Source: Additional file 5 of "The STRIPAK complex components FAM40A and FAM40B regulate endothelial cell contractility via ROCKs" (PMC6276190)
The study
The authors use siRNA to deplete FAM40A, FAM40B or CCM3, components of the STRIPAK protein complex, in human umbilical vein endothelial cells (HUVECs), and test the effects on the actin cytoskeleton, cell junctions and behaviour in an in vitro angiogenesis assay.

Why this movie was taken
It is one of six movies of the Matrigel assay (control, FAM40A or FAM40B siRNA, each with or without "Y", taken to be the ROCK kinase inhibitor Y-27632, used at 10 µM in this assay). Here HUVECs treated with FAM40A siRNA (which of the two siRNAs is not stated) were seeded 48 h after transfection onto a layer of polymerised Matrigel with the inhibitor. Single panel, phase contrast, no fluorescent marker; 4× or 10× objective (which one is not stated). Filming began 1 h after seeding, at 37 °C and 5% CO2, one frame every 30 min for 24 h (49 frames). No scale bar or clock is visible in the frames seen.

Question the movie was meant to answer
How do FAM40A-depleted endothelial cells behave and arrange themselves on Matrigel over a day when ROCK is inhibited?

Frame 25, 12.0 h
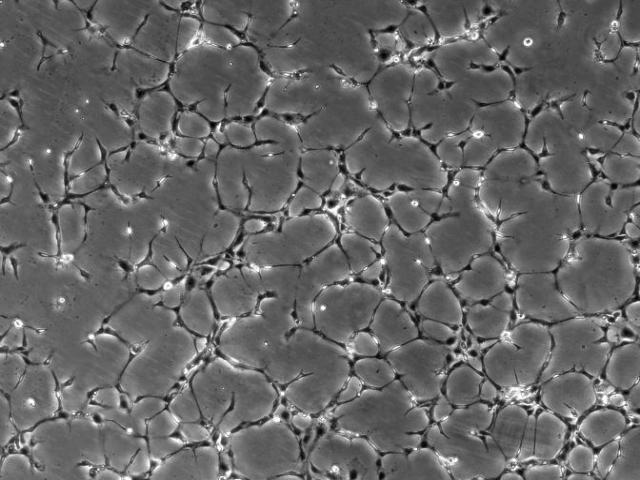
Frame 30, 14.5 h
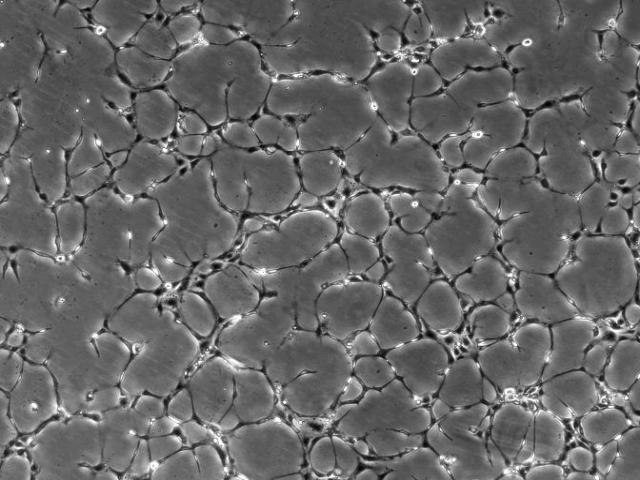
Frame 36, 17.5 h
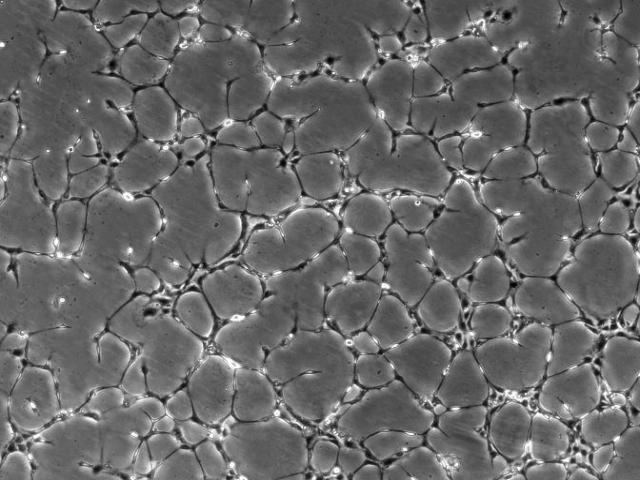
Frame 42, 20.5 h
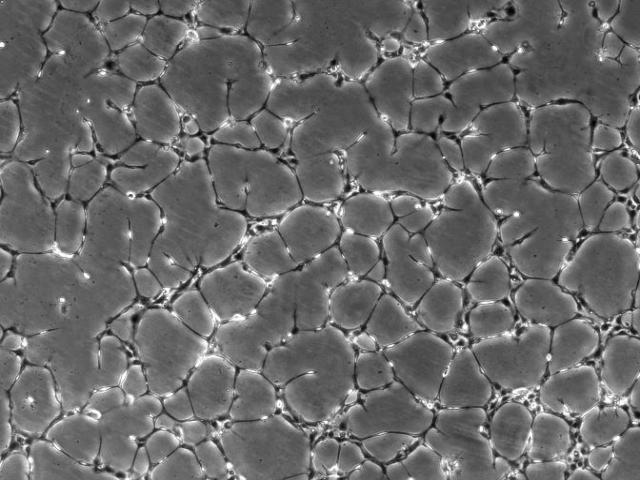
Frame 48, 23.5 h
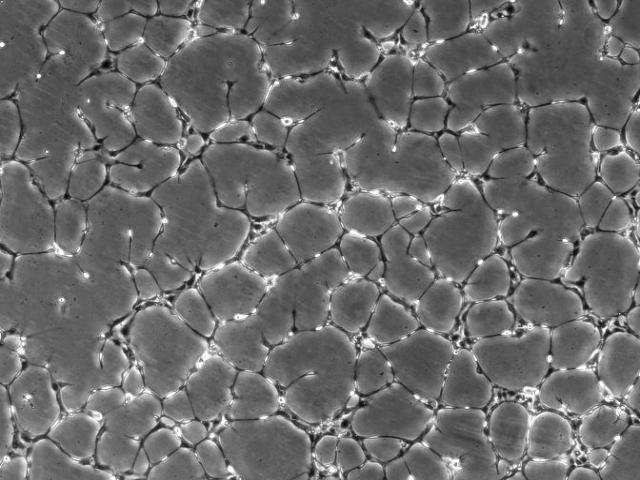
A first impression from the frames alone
A stretched link vanishes within one frame, while nearby free-ended processes persist for ten hours. Seen: the long thin link is intact at 11.5 h, and by 12.0 h only short stubs remain at its two ends. A curved free-ended process in the neighbouring loop, by contrast, keeps nearly the same length and place from about 13 h to 24 h. Inference: these cells, or their links, can shorten by a long distance in under 30 min, so a general inability to retract is a poor explanation for the persistent dead ends. A bridged link may carry tension and recoil passively when it fails, whereas a free end has nothing pulling on it and may rest as a stable, gel-attached structure. The notes attribute both to weak retraction or chance. The contrast suggests that attachment state and load decide which processes disappear.

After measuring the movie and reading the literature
One thin cell link breaks; no attachment rule
One thin strand between vessel-forming cells gave way within half an hour, but it had opened once before and left a faint line behind, and a small hand-picked sample did not show that joined strands reliably vanish sooner than free-ended ones.

What cannot be decided comes first. The movie measures no force, 30 min sampling cannot show recoil, and the comparison of bridged and free-ended processes is small, hand-picked and unblinded. The claims below concern one link, one curved dead end, and samples from three movies.

Endothelial cells depleted of FAM40A and treated with Y-27632 build a loop network on Matrigel. The first reader saw one thin link vanish between 11.5 and 12.0 h while a curved dead end nearby lasted for hours, and proposed that attachment and load decide which processes disappear.

Both sightings are mostly real. The link is continuous at frame 24 and reduced to two stubs at 25. Its contrast falls from 15.9 to 6.7 grey levels, close to empty gel, with no stage jump. The curved process holds its place from about frame 26 to 49.

The details change the story. The contact was not a long-standing cable: present at frames 14-18, open at 19-21, rejoined from 22, lost at 25. Contrast was already falling from frame 22. A faint line, absent early, seems to stay in the gap, though near the noise limit. The upper stub does not visibly snap back; the lower cell shortens over about two hours, then sends a lasting free-ended process up the same line. The curved 'process' may be a whole spindle cell, a poor match for a thin strand.

One pair cannot carry a rule. By eye about 11 of 18 bridged links lasted to the end, and some of 23 free-ended processes retracted or vanished unbridged. A contrast score was less kind to bridges (10 of 18 lost by 12 h, against 10 of 23 free) and early losses leaned towards the first reader's rule: 4 of 18 against 1 of 23 at 1 h, p 0.15. With such numbers an effect is not excluded. In control cells with inhibitor the trend was reversed (1 of 10 bridged against 9 of 14 free lost at 4 h, p 0.01); in untreated controls there was no significant difference. The score also counts displaced strands as lost, so neither trend is firm.

The source paper reports transient protrusions, likely retraction fibres and rescued loop counts, without link lifetimes. A 2019 Matrigel study already describes long narrow clusters that break and retract, and slower patterning with Y-27632. The best reading is ordinary turnover of one contact. Its cause is untested, and the attachment rule is unsupported, not disproved.

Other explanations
1. Passive elastic recoil of a loaded link, with attachment and load deciding which processes disappear: about 15%. FOR: one-interval loss with stubs at both ends; a long-lived free-ended neighbour; in the main movie bridged losses run ahead early (+0.5, 1, 4, 8 h: bridged 2, 4, 7, 8 of 18; free 1, 1, 5, 8 of 23), but Fisher p 0.57, 0.15, 0.31, 0.75, a low-powered test. AGAINST: no visible snap-back of the upper stub; the lower cell shortens over about 2 h; the trend reverses in siControl+Y (bridged 2, 1, 1, 1 of 10; free 7, 8, 9, 7 of 14; p 0.21, 0.03, 0.01, 0.08) and is absent in siControl (bridged 0, 1, 6, 8 of 15; free 0, 2, 6, 10 of 11; p 1.0, 0.56, 0.69, 0.08). Tension was never measured.
2. The link left the focal plane or only its optical contrast changed: about 15%. FOR: the residual line is blurred, and other processes blur in place (D3, D4, B10). AGAINST: nearby cells stay sharp and the strand never regains contrast in the gap.
3. Active retraction by the island cell: compatible with the best explanation, not separable from it. FOR: the lower cell shortens over frames 25-29. AGAINST: an upper stub remains too, so the break lay mid-strand.
4. Stage jump or spliced frame: under 2%. Drift 0.0 px, normal frame difference.

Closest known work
PMC6834294 (opened by passages; Matrigel patterning reflects multicellular contractility) is the nearest. Same: on Matrigel 'long and narrow clusters eventually break and retract, letting the adjacent holes merge'; blebbistatin or Y-27632 slows hole growth. Differs: mainly A431 carcinoma cells in the passages read, no FAM40A knockdown, no comparison of bridged and free-ended processes seen in those passages. Left as new: only one contact that opens, rejoins and fails again, with a possible faint track; no general result.
PMC6276190 (source, opened): transient protrusions and likely retraction fibres, no link lifetimes.
PMC6327038 (abstract only): cell-force matrix reorganisation underlies endothelial network assembly; fibrous matrices.
PMC4848558 (abstract only): Rho loss impairs retraction of tails and membrane extensions in macrophages; other cells.
PMC4401640 and PMC4401649 (abstracts only): vessel pruning in vivo; different system.

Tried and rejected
Automatic ridge segmentation and branch classification was dropped: overlays showed halo false positives, then bridges broken into false free ends. A first intactness score failed its positive control, calling the known link lost only at +2 h, so its counts were discarded. The second score calls the link lost at +0.5 h and keeps the curved process, but still counts sideways movement and merging as loss; many losses in the two control movies are displacement, which also weakens the siControl+Y reversal. By this score sustained one-step losses at some time were common in both classes: main 12 of 18 bridged and 13 of 23 free; siControl+Y 4 of 10 and 12 of 14; siControl 10 of 15 and 10 of 11. Late losses: main at 12 h, 10 of 18 and 10 of 23; siControl+Y at 11.5 h, 2 of 10 and 6 of 14; siControl at 11.5 h, 8 of 15 and 6 of 11. Samples are hand-picked from one frame and unblinded; p values are uncorrected for several time points and for dependence within a field. Tip tracking of the curved process failed. No scale bar, so no lengths in µm.

